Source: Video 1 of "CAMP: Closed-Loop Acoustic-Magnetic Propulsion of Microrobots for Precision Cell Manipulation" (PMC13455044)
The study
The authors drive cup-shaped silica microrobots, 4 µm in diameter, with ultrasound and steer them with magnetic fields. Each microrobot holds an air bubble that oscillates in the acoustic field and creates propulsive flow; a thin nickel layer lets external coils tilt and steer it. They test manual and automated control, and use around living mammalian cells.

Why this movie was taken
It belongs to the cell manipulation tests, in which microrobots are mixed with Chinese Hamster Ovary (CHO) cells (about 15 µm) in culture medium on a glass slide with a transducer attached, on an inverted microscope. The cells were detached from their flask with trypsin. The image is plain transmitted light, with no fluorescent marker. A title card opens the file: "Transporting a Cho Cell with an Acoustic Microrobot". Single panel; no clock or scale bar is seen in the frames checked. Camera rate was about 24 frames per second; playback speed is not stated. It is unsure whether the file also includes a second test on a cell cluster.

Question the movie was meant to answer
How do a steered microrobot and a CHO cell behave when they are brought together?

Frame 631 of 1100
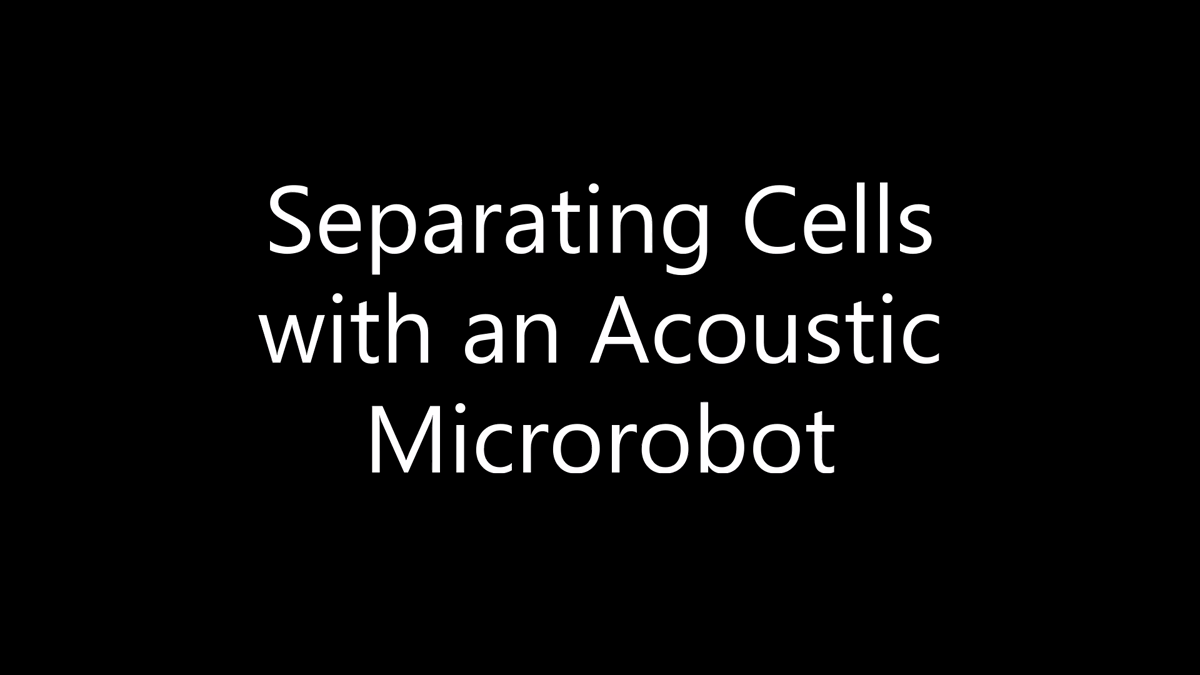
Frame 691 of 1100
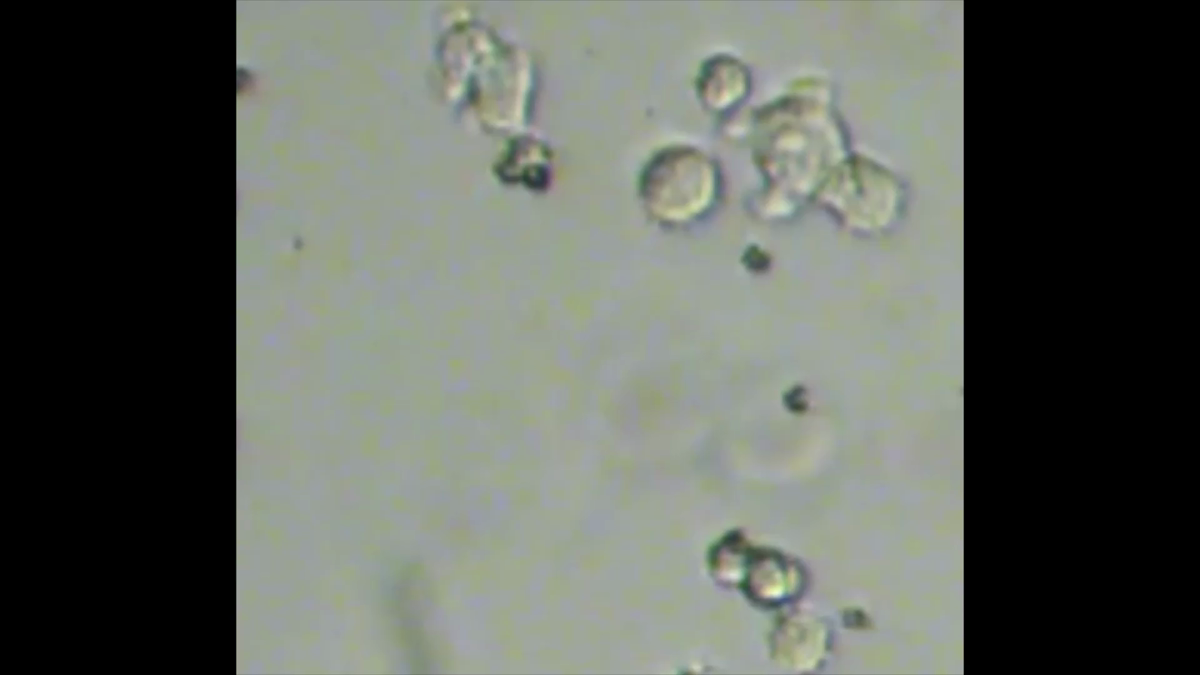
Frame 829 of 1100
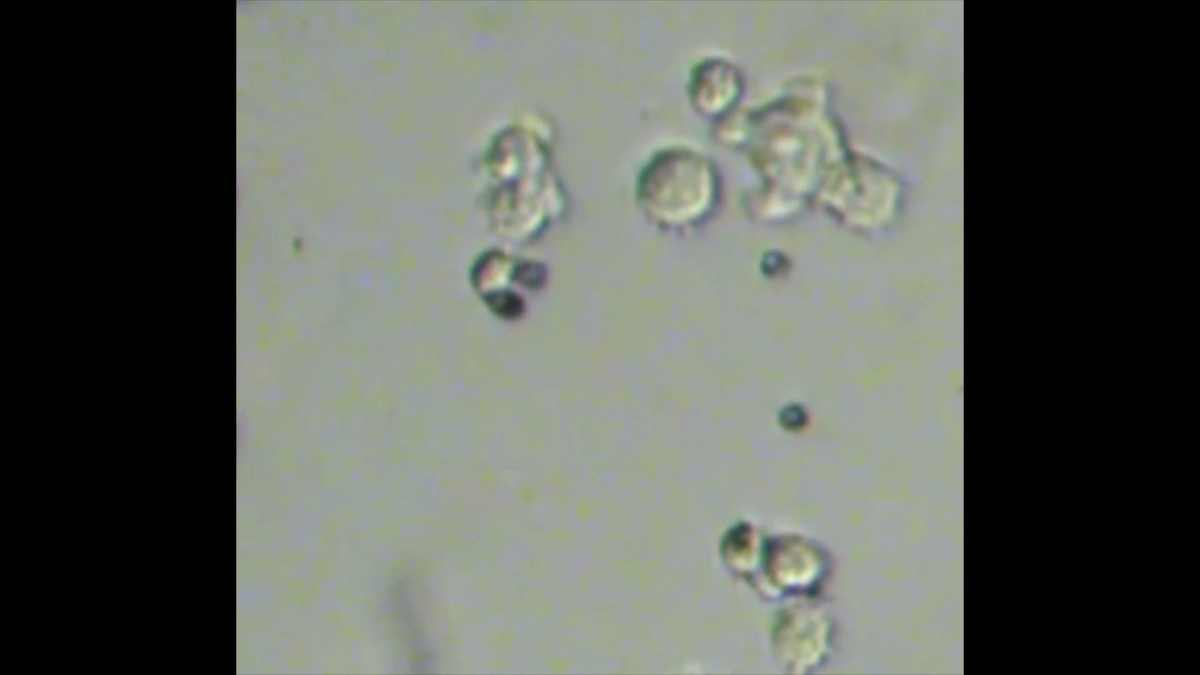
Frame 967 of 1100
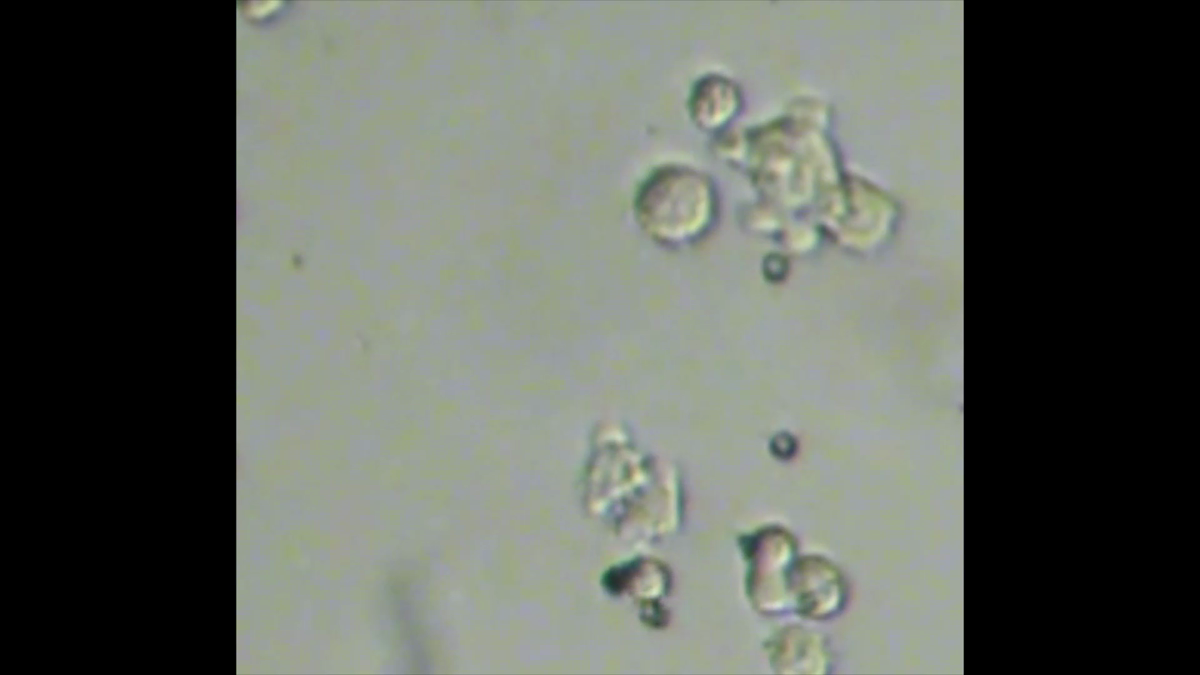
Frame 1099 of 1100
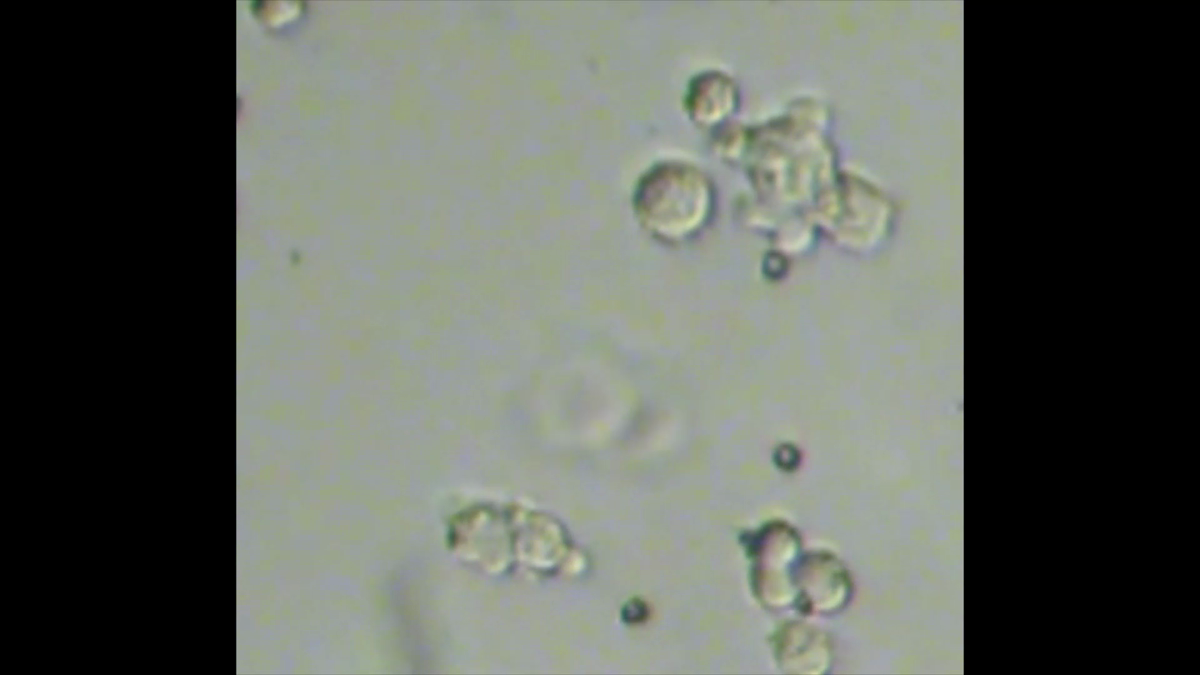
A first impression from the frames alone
The pair follows its carrier across a gap with no visible link. Seen: the carrier and the two large cells are separated by clear medium through most of the tow, yet the pair keeps following over several cell diameters. Later the carrier pushes the pair back and then leaves without it. Established: membrane tethers and DNA strands are often too thin or too low in contrast for plain transmitted light, and oscillating bubbles can attract nearby objects. Inference: an unseen sticky strand or tether fits the tow, while acoustic attraction or streaming fits the easy parting; both may act, and background flow may contribute.

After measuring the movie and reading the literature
Towed cell clump trails across a pale gap
In one filmed event, a two-cell clump kept following a small cell that microrobots were pulling away from it, across a narrow and faintly pale gap; a soft strand between the cells is a likely but untested link, and dragged fluid may explain part or all of it.

The cause of the trailing is untested: the movie has no sound-off period, no stain and only one event. What can be said is what is seen, and which account fits it best.

A cell is being pulled off its own clump, and the clump trails behind before the two part. The first reader treated the small dark-studded body as a vehicle. The paper calls it the target CHO cell, with two microrobots attached, detached from a suspension cluster, and Fig 2B shows three stills. At frame 691 it touches the two larger cells.

The trailing is real in this one event. From 829 to 951 the small cell and the pair move down the field at nearly equal speed without measurable lag. A strip with a median of 20-24 px, about a quarter to a third of a round cell, separates them in the frames where they could be segmented apart, 88 of 151 overall. In a later leftward run the pair follows again and turns so that its near end leads.

The strip is not plainly empty. The side facing the pair is the brightest part of the small cell's rim in 16 of 20 frames, and not in 4. A gap between other cells also glows, so overlapping halos may explain it. No discrete strand is resolved.

Background flow is a partial helper at most: floaters drift the same way as the first tow, but the leftward pull goes against it. One loose bead near the small cell moved about 10-15 px while that cell ran more than 200 px, which speaks against general attraction unless the bead was stuck to glass. The paper attributes a repelling flow to the cup's open end.

Several results go against a simple strand. The gap was smallest in the fastest run, its link to speed is weak, and at parting there was no recoil: the pair kept sliding after the departing cell with decaying speed, as a fluid wake would produce, though a yielding strand would too.

I put a stretched remnant of cell-cell adhesion at about 50 per cent and fluid entrainment at about 30. Drawing membrane tubes from cells is known, as are close-range acoustic forces. The source reports the detachment, so only the trailing gap is additional. It did not recur in the sampled frames of three other movies, and the scale is uncertain. Switching sound off mid-tow, with a membrane dye and DNase, would decide it.

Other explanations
1. Entrainment by flow around the moving, streaming carrier (about 0.3 as main cause). For: the pair keeps moving towards the departing carrier with decaying speed; zero lag fits this too. Against: 1 loose bead barely follows; the paper says flow from the open end pushes cells away, and in the release clip the single cell is displaced with robots close by.
2. Acoustic attraction (about 0.1 as main cause). For: attraction near oscillating bubbles is established, and the source names a Bjerknes force, for bubble and substrate. Against: a gap persists when the carrier slows (971-995), though streaming repulsion could hold it open; the same loose bead.
3. Background flow alone (about 0.05). For: floaters drift down-right by eye, the first tow's direction, and the freed pair creeps about 0.6 px/frame that way, about a fifth to a quarter of tow speed. Against: the pair goes left against it in 1003-1041.
4. Contact outside the focal plane, so the gap is only a projection (about 0.05). For: objects lie at different depths. Against: the gap remains as the pair turns. Not excluded.

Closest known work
Nearest: PMC13455044 (source, opened, read in full): the same event reported as detachment of a cell from a cluster. Left as new: only the description of the trailing and its gap, in 1 event, with its cause untested.
PMC8832490 (opened, passages): actin motors pull lipid nanotubes, about 200 nm wide and tens of micrometres long from vesicles, and also from cultured cells. Same idea of membrane tubes drawn from cells; differs in labelled membranes, motor-driven pulling, no microrobot.
PMC13542413 (opened, passages): review of acoustic manipulation, secondary Bjerknes forces, bubble streaming that draws particles in, steered bubble swimmers. The passages read show no cluster trailing a cell pulled from it.
PMC10724404, PMC11297829, PMC4438614, PMC10745532: not opened, search openings only; bubble or acoustic microrobots. Searches on tethers, DNA clumping and cell-pair separation gave no direct match.

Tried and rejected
Automatic carrier tracking jumped to a neighbouring cluster and was discarded. Gap values near 4-5 px (63 of 151 frames) were merged masks and were dropped. Phase correlation on static cells gave apparent shifts up to about 16 px; template matching after 1037 gave steps within about 6 px, and the field looks fixed by eye over 691-1099, so the first was taken as window contamination, which was not proved. A fixed maximum gap as proof of a taut tether: not established. Recoil at parting: none seen. Pale gap as proof of a strand: rejected, since a halo control also glows.

